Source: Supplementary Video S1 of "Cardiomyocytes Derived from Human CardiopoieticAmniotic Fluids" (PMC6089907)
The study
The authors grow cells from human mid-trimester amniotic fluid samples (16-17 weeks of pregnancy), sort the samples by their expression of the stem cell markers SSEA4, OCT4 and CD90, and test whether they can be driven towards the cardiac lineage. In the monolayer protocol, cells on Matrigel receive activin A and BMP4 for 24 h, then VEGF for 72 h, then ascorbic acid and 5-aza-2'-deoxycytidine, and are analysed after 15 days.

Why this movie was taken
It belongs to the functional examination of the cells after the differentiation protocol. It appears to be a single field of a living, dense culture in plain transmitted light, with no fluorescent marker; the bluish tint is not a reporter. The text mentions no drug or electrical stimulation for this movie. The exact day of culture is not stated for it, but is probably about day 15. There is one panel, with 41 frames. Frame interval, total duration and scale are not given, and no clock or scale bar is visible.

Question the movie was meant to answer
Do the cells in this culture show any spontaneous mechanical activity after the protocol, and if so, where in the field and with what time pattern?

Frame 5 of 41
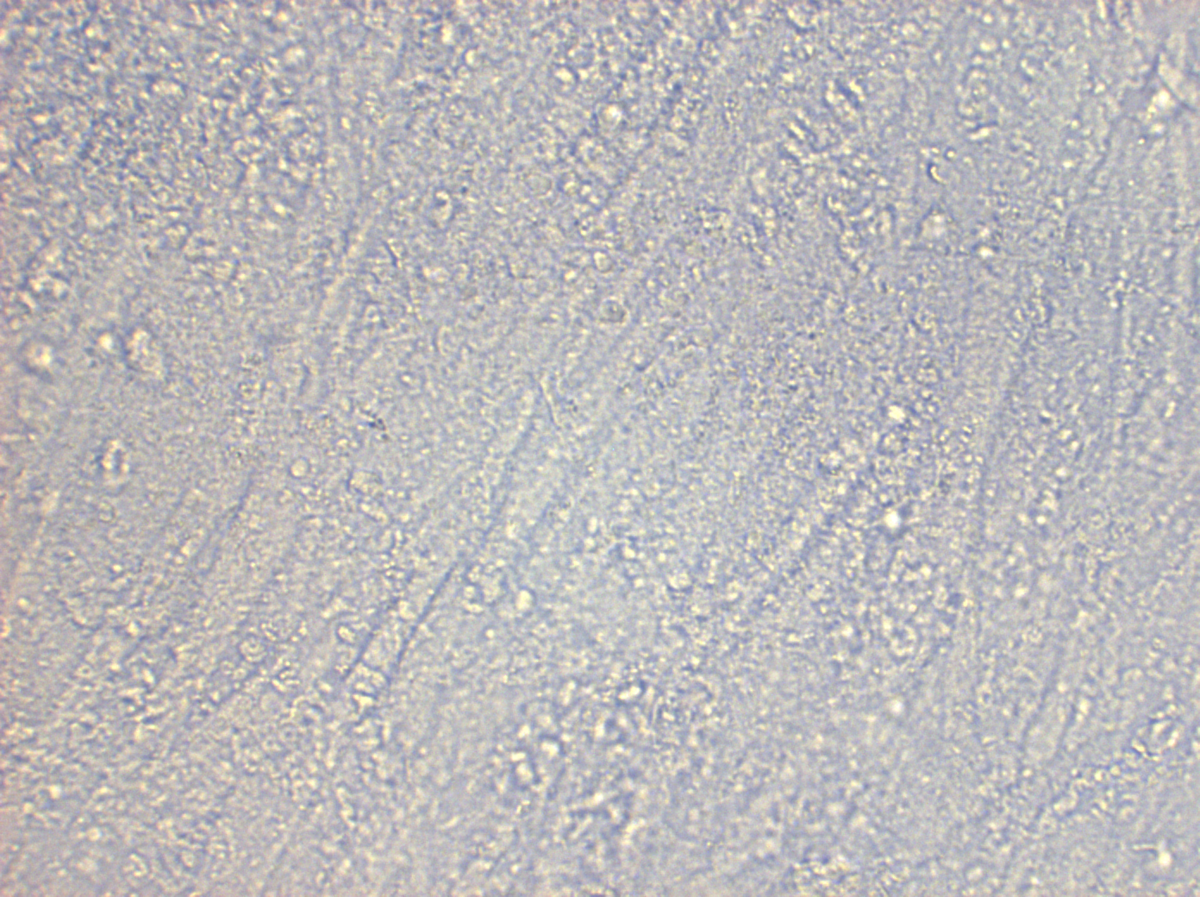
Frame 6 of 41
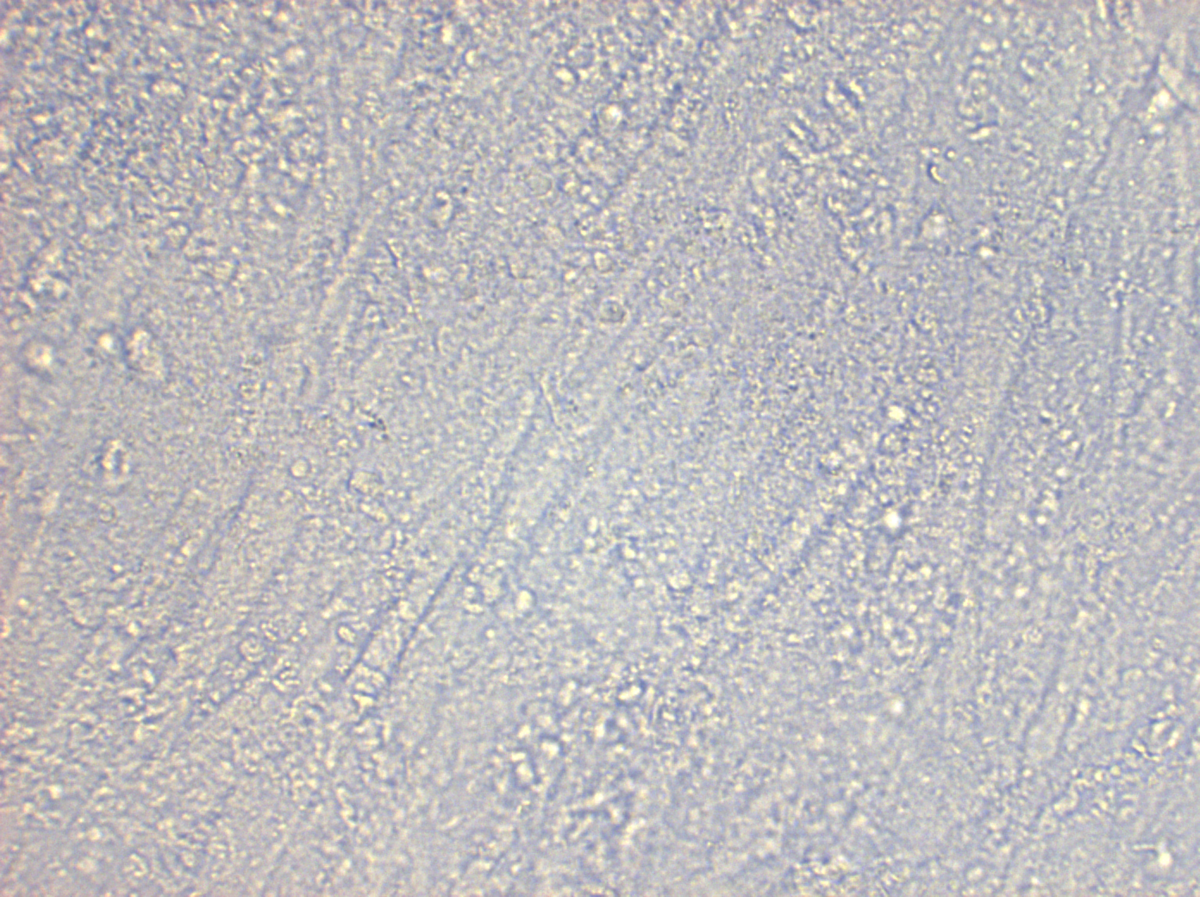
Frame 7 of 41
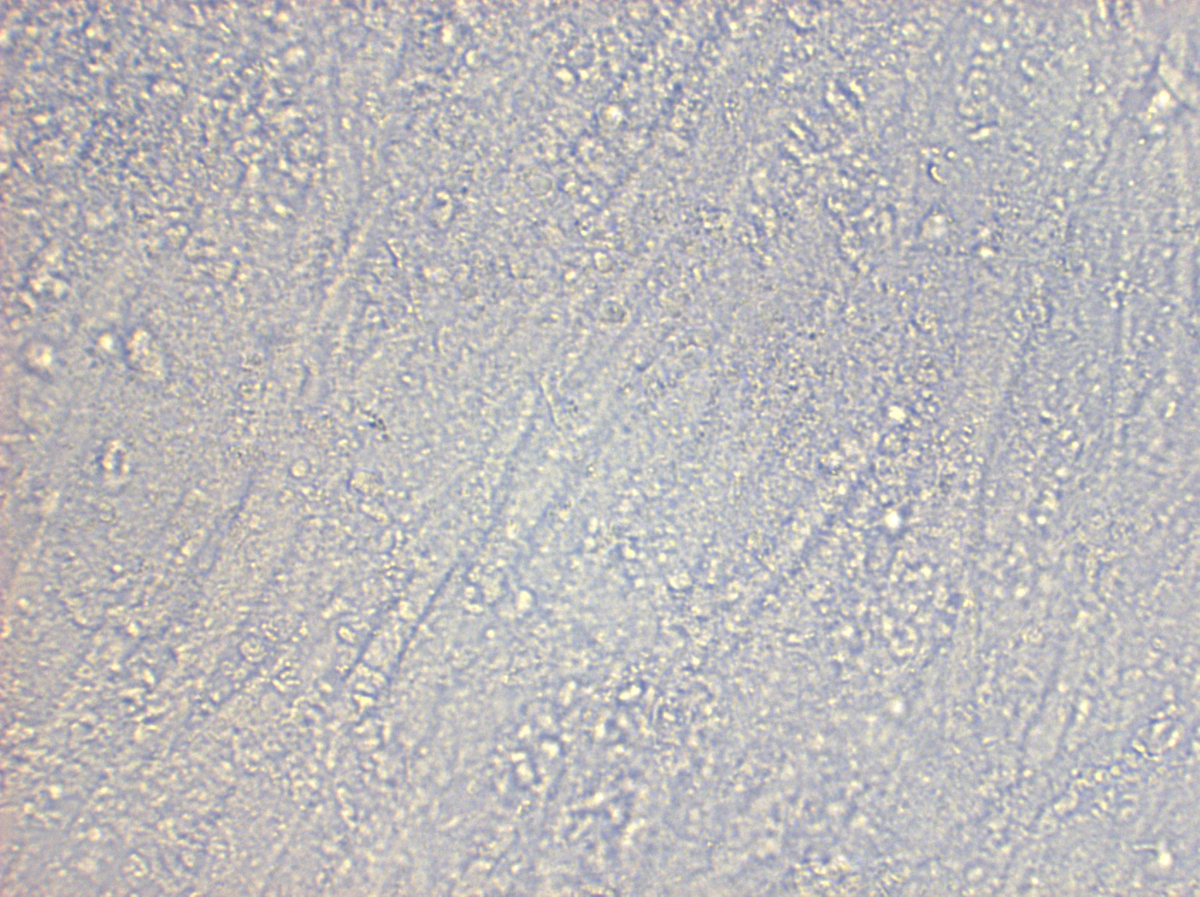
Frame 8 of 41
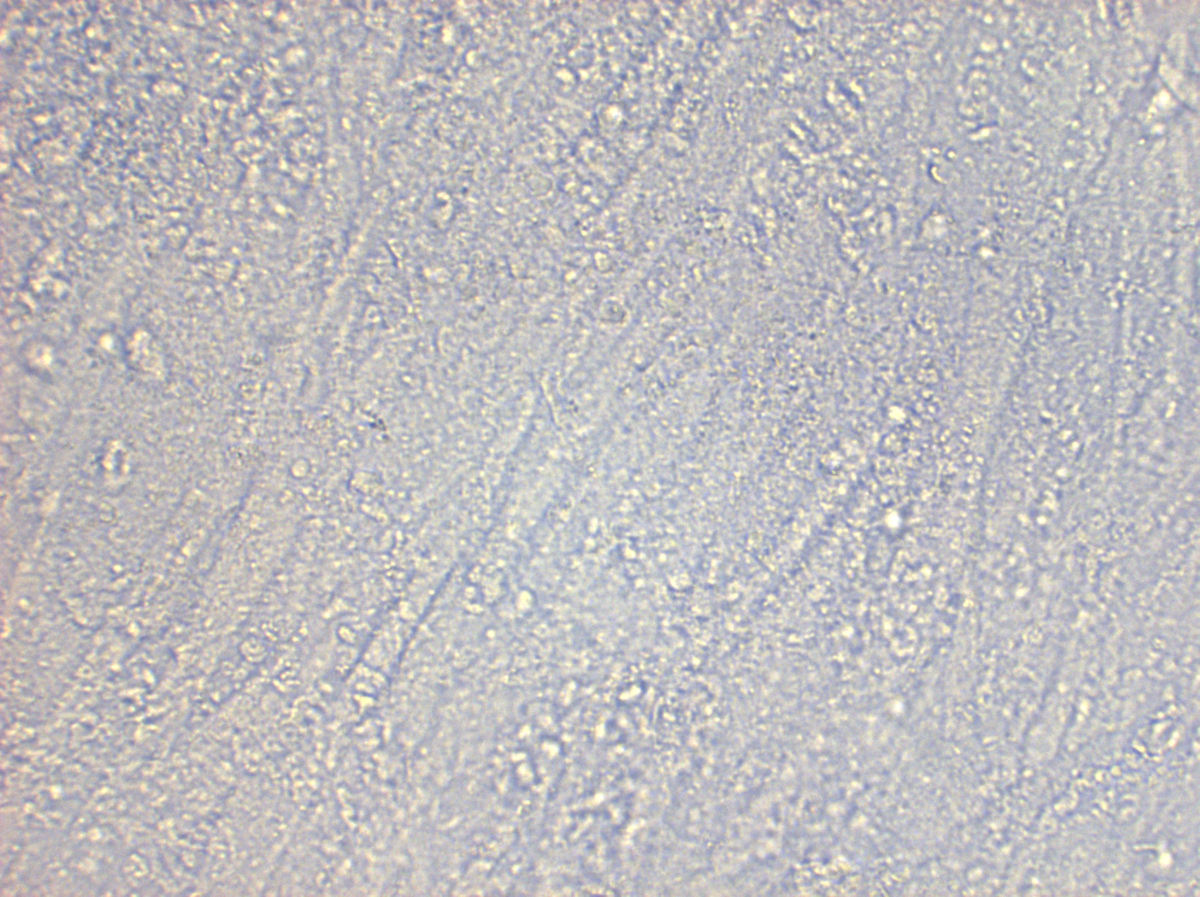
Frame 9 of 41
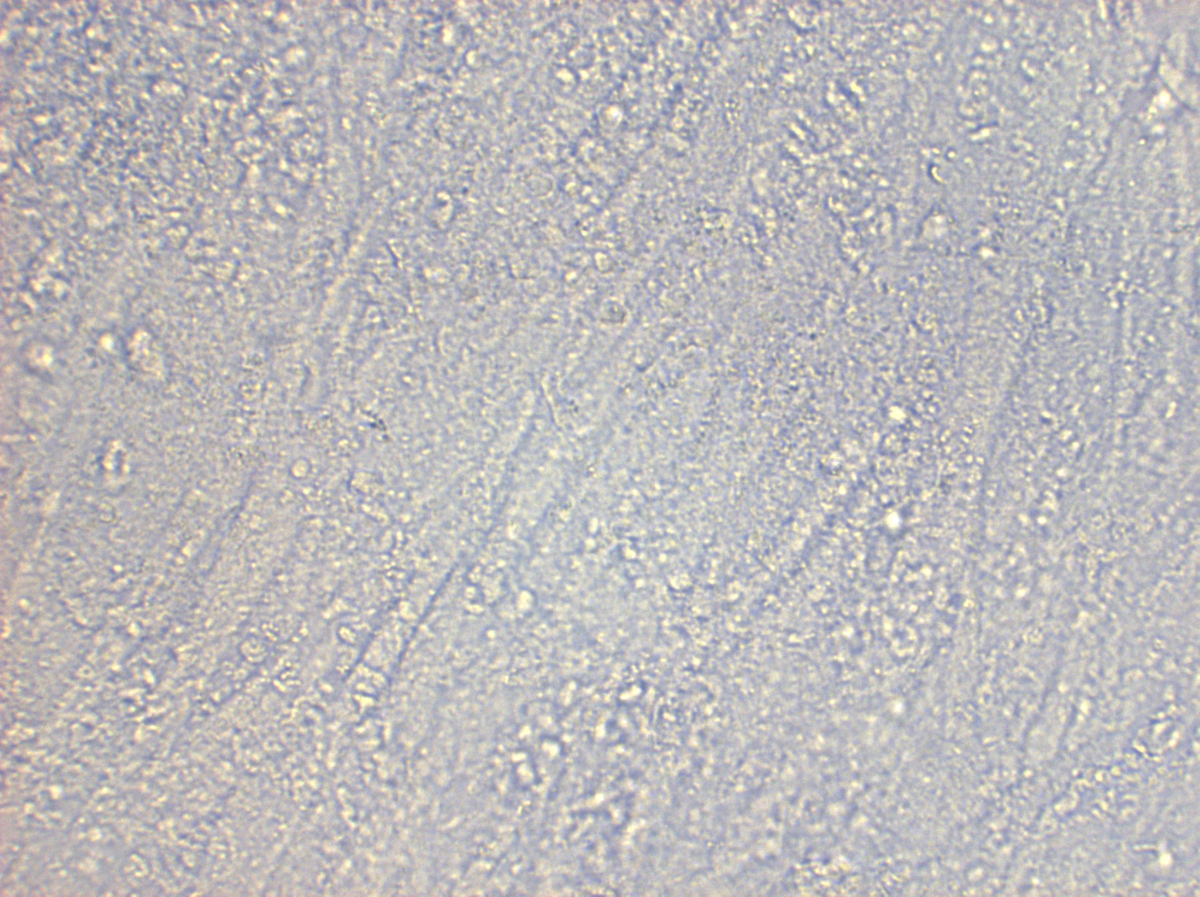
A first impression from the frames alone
Six brief, reversible excursions of the whole layer, alike in form but different in size. Seen: at frames 4, 10, 16, 23, 31 and 38 the same vesicles lose or fill their rims, granules coarsen and the dark speck fades, and by the next shown frame the resting look is back. Frame 16 looks like a further step of the same change seen at frames 4, 10, 23 and 38, and frame 31 like a weaker one. Inference: one variable, the height of the layer relative to the focal plane, probably explains most of each event. Spontaneous twitches in a connected or underlying layer could do this, and so could recurrent movement of the dish or focus. The events answer the question of whether anything recurs, but not what drives it.

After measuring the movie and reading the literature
The "beats" shift the whole picture together
In the only movie offered as evidence that these amniotic fluid cells beat, all six brief jerks move and refocus the whole visible field almost as one piece, which looks more like movement of the dish or microscope than a contracting patch of cells, although the movie contains nothing fixed to the dish that would settle it.

The source paper cites Video S1 for rare foci of spontaneous contraction in cultures derived from amniotic fluid. The movie cannot prove what drives its six events: nothing known to be fixed to the dish is visible, and no blocker, calcium dye or focal series was recorded with it. What follows is one field and six events.

All six events reported by the first reader are real. Frames 4, 10, 16, 23, 31 and 38 stand clear of rest and repeat one form at different sizes; frame 16 is about twice the ordinary event and frame 31 about half. The fifth begins faintly in frame 22.

What moves is everything in view. In 1,322 of 1,326 window-events the layer shifts within 30 degrees of one common direction, while its texture changes. The other four matched too poorly to read. A beating patch should draw its surroundings together. No such pattern was seen, and artificial contractions of 1 px or more, added to a real event, were plain; one of 0.5 px repeated every time would be harder to exclude. A simple pull from outside the field fits no better than uniform translation.

The movement is not perfectly rigid. Two fine-grained patches deviate in the same way each time. After event 16, however, the resting field keeps about 11% of the event's contrast change, and these local deviations persist at the same fraction. That favours one optical cause for both, although only one of six events leaves a clear remainder. The uniform-refocus fit explains little beyond the shift, and local contrast change is uneven; a thick layer may explain both, but neither supports pure refocus by itself.

The first reader's single variable also needs a second one: sideways movement differs between events with similar contrast change.

I infer a dish, stage or focus that is jolted and settles (about 78%). The main rival is a focus out of view dragging a stiff sheet (about 15%). The 6-8 frame interval fits either, and there is no time scale.

The paper presents the movie as contraction, but the passages read, all six figures and the supplement give no motion trace, rate, location or control. Movie S2 is a calcium recording and cannot test this. In published work, beating sheets move differently from place to place, and another group saw no contraction in amniotic fluid stem cells under a different protocol. The result is a caution: this movie alone neither establishes nor disproves beating. Beads fixed to the dish, with and without blebbistatin, would decide.

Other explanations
1. A beating focus outside the field drags a connected or partly detached sheet (inferred, about 15%). For: semi-regular timing, fixed form, axial plus lateral motion; the authors saw the live culture and called it contraction; a lasting slip after the largest pull is also possible in tissue. Against: a simple decaying pull fits worse than uniform translation in five events, with a tie only at 20,000 px in event 31. A sheet moving as a stiff raft is not excluded by this model.

2. A contracting focus inside this field causes the events (about 5%). For: reproducible local deviations up to about 1.4 px in two fine-grained zones, left (x 96-264, y 240-550) and right of centre (x 600-790, y 310-410), event-to-event r 0.77-0.90 in x and y. Against: no convergent pattern seen, lowest image correlation there, relative change tracks fine texture (r=0.70), and deviations persist after event 16 in the same proportion as the contrast change (0.110 and 0.112). Weak contraction of about 0.5 px or less, hidden under the whole-field movement, remains possible.

3. Digital artefact (splice, duplicates, rescaling; about 2%). Against: no duplicates, graded amplitudes, onset at 22 and relaxation after 16. My test with camera-fixed noise was inconclusive.

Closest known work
NEAREST: PMC6089907 (source, opened): the same events, presented as beating. Left as new: only the measurement that the six events are near-common translation plus contrast change; this is a caution about one movie, not a biological finding.

PMC6349909 (opened): amniotic fluid stem cells under a Wnt-based protocol gain cardiac markers but do not contract in two weeks. Similar source, different protocol; not a test of this movie.

PMC7794729 (opened): review saying differentiated amniotic fluid stem cells do not contract spontaneously, while cardiomyocytes from amniotic-derived iPS cells do.

PMC7511828 (opened): beating iPS-derived cardiomyocyte sheets; contraction starts at several sites and the direction of motion varies with pacing site. Here one direction dominates, at another scale and unknown frame rate.

PMC3984432 (opened): single beating cells analysed from a focus point, with sectors that differ and parts that do not move.

PMC10799933 (opened): software comparison; nothing on whole-field motion in the passages found.

PMC5435315 and PMC7504221 (not opened, listings): reprogrammed amniotic cells that contract; later work on the same named cells.

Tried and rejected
- In-field contraction: block tracking with synthetic positive controls, on a resting frame and on top of event 10 at three places and two widths, and 48-px tracking. Not supported at 1 px or more; weaker recurrent motion not excluded.
- Outside point source with 1/r or 1/r2 decay: worse than uniform translation, apart from one tie at the largest distance.
- Uniform 2-D filter plus shift as full explanation: small gain only.
- Local spectral ratios: in the 4-8 px band they average 1.19-1.21 (range 1.01-1.49) in ordinary events and 1.42 (0.97-2.15) in event 16. This is not uniform and may reflect texture; it does not show equal defocus everywhere.
- Camera-fixed noise: contaminated by specimen smear, inconclusive.
- One tracking script failed on a library argument and was rewritten.
- Three searches for stage or focus motion mistaken for beating found nothing directly on point; titles and abstracts only.

